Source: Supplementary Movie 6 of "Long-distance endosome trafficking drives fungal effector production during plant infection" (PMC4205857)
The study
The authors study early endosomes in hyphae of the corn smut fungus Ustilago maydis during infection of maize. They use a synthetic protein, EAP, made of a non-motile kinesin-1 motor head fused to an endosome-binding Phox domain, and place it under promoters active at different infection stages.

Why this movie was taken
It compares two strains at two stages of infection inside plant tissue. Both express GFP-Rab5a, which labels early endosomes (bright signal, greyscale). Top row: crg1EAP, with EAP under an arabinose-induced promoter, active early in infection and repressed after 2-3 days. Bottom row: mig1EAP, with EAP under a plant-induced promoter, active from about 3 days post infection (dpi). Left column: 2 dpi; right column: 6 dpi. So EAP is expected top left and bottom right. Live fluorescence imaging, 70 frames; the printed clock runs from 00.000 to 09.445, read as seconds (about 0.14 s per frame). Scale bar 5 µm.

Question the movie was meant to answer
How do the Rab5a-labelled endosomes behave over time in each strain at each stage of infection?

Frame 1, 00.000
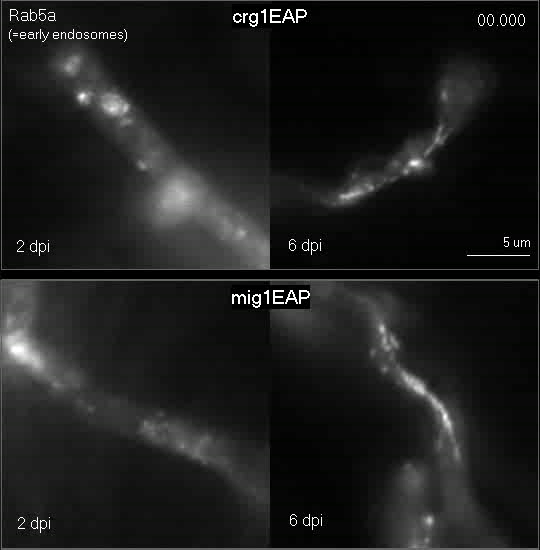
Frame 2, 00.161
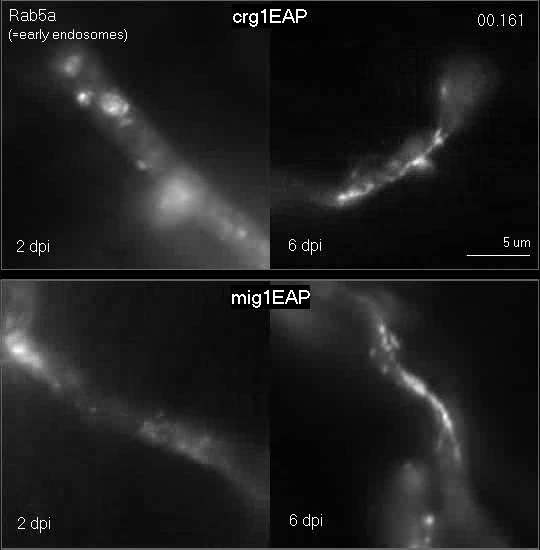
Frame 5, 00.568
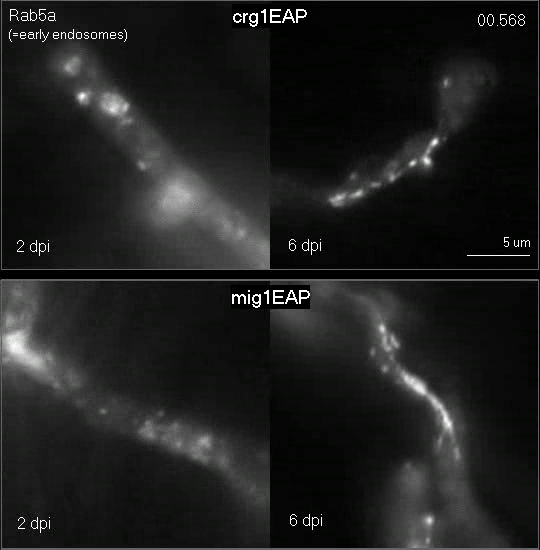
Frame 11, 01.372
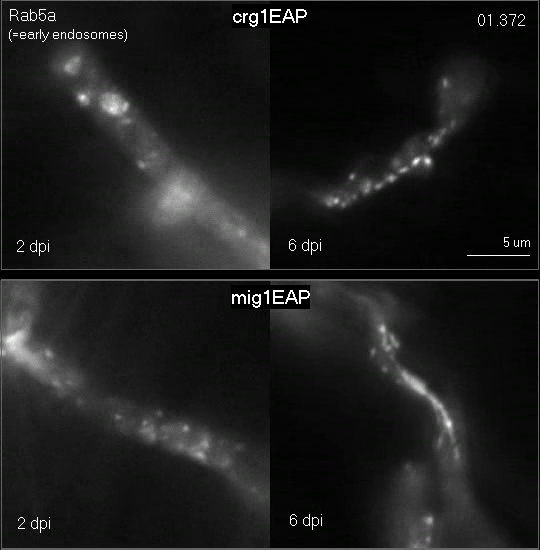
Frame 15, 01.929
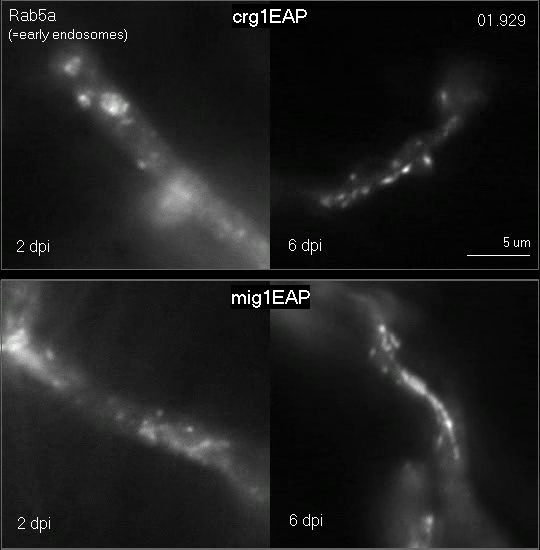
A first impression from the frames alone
The outer limit of the endosome population may swing in and out with a cycle of about 4 s. Seen in frames: judged by eye, the bright outer end of the row lies far out near frames 15-18 (about 2 s), withdraws toward the bend by frames 30-38 (4-5 s), extends again by frames 46-48 (about 6.2-6.5 s), and withdraws further from frame 60 (8.1 s). The swing is roughly 1-2 µm, while the rounded end does not shift with it. The notes describe each step separately, but together they suggest a partly collective back-and-forth movement. Established knowledge: kinesin-3 and dynein move these endosomes individually in both directions. Inference: neighbours may switch direction together, share a microtubule bundle that itself slides or bends, or turn repeatedly at one microtubule end. Two cycles are too few to show periodicity, and faint signal remains in the outer stretch.

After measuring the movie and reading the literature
Endosome row's edge wanders; no group swing shown
In one fungal cell the visible outer end of a row of moving endosomes shifts by about one micrometre, but the shift depends on how brightness is weighed and on endosomes moving in both directions, and no shared or rhythmic swing could be shown.

Not testable here: motors, microtubule ends and true periodicity, since there is no tubulin label, no focus series and only 9.4 s of one cell.

In this crg1EAP hypha at 6 dpi the endosome anchor is no longer expected and endosomes move again. The first reader saw the outer end of the row go out, in, out and in, and suggested a partly collective swing of about 4 s.

One excursion is visible. Weighted by brightness, the outer limit lies near 5.0-5.3 µm in frames 9-20, 6.1 µm at frame 37 and 5.4 µm at frames 50-52. The cell does not drift. But when every spot counts equally, the withdrawal disappears: the three outermost spots average 5.61, 5.31 and 5.18 µm in frames 15-20, 30-38 and 46-52. Faint endosomes stay out while brighter ones move in. The final withdrawal also depends on the measure, because a blurred patch appears at 3-5 µm near frames 55-57.

Kymographs resolve the outer region into crossing lines. A bright line moves inward at about 0.7 µm/s in frames 20-44, while other tracks move outward. Of 26 outer tracks, points moving outward and inward are equally common (22% each), and 66% of frames contain both. Neighbours share direction no more than time-shifted tracks (0.488 versus 0.496, p=0.58). The test detects an added swing of 0.5 µm but not 0.25 µm. Excursion size and power near 4 s are within random-walk and shuffled-track nulls (p=0.17-0.96).

Against my reading: blanking the bright line reduces the excursion only from 0.78 to 0.50 µm, so several endosomes contribute. Its identity is uncertain in the crowded frames 30-38. Parked marks shift by 0.2-0.7 µm, with correlations to the edge of -0.47, -0.02 and +0.79; their disagreement speaks against one moving bundle but does not rule out local movement. In other panels, shared direction was absent in 3 of 3 of Supplementary Movie 5, but one of three in the main movie reached p=0.02. Anchored panels still show edge variation of 0.2-1.15 µm.

The source text says motility is re-established, and Figure 3b plots crossing, reversing lines for this condition. The reviews opened describe kinesin-3 and dynein driving such movement. The edge is not discussed. I rate uncoordinated individual movement, seen through brightness weighting and limited focus, at about 85%, and the finding as ordinary.

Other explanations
1) Sliding or bending microtubule bundle carrying the group: about 3%. Needs all marks to move alike; parked marks correlate with the edge with opposite signs or none (-0.47, -0.02, +0.79) and by 0.2-0.7 µm, against 1.1 µm for the edge; a side spot holds to 0.06 µm. The required test, labelled tubulin, does not exist here. 2) Shared switching of direction: about 4%. Not detected, but swings of 0.25 µm would be missed, and time-shifting also changes spot density. 3) Repeated turns at one microtubule end near 4.5-5 µm as the cause of a recurrent edge: about 3%, untestable without tubulin. 4) Focus, brightness or encoding as the main cause: about 5% for frames 20-50, since moving lines can be followed; it strongly affects frames 55-70. 5) Stage drift: excluded.

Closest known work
Nearest: PMC4205857 (source, opened): same strain and stage, individual bidirectional motility plotted; the edge is not discussed. PMC4148197 (opened in passages): kinesin-3 and dynein drive bidirectional fungal endosome motion with pauses and turns, dynein loading mainly at microtubule plus ends; no group swing. PMC5476193 (opened in passages): stochastic models of Ustilago endosome traffic; its reference list names a 'pulsing states' model (Lin 2011), not found in search and not read, a lead only. PMC4895713 (opened in passages): endosomes run along laterally bending microtubules; lateral, not axial group motion. PMC10662051 (abstract only): opposing motors suffice for reversals. Left as new: nothing established; only an unplotted description of one cell's edge.

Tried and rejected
Threshold edge traces: unstable by >1 µm. Raw centre of mass: drifts outward from 9.65 to about 8.2 µm, no cycle, affected by growing haze. 'One bright endosome makes the sweep': tested by blanking it, explains only about a third, withdrawn. 'Parked endosomes do not move': narrowed after measurement. Shared-direction test in mig1EAP 2 dpi: p=0.02, one of eight panel or region tests, effect 0.007 µm²/s², uncorrected and not pursued. Search for the pulsing model found nothing relevant.

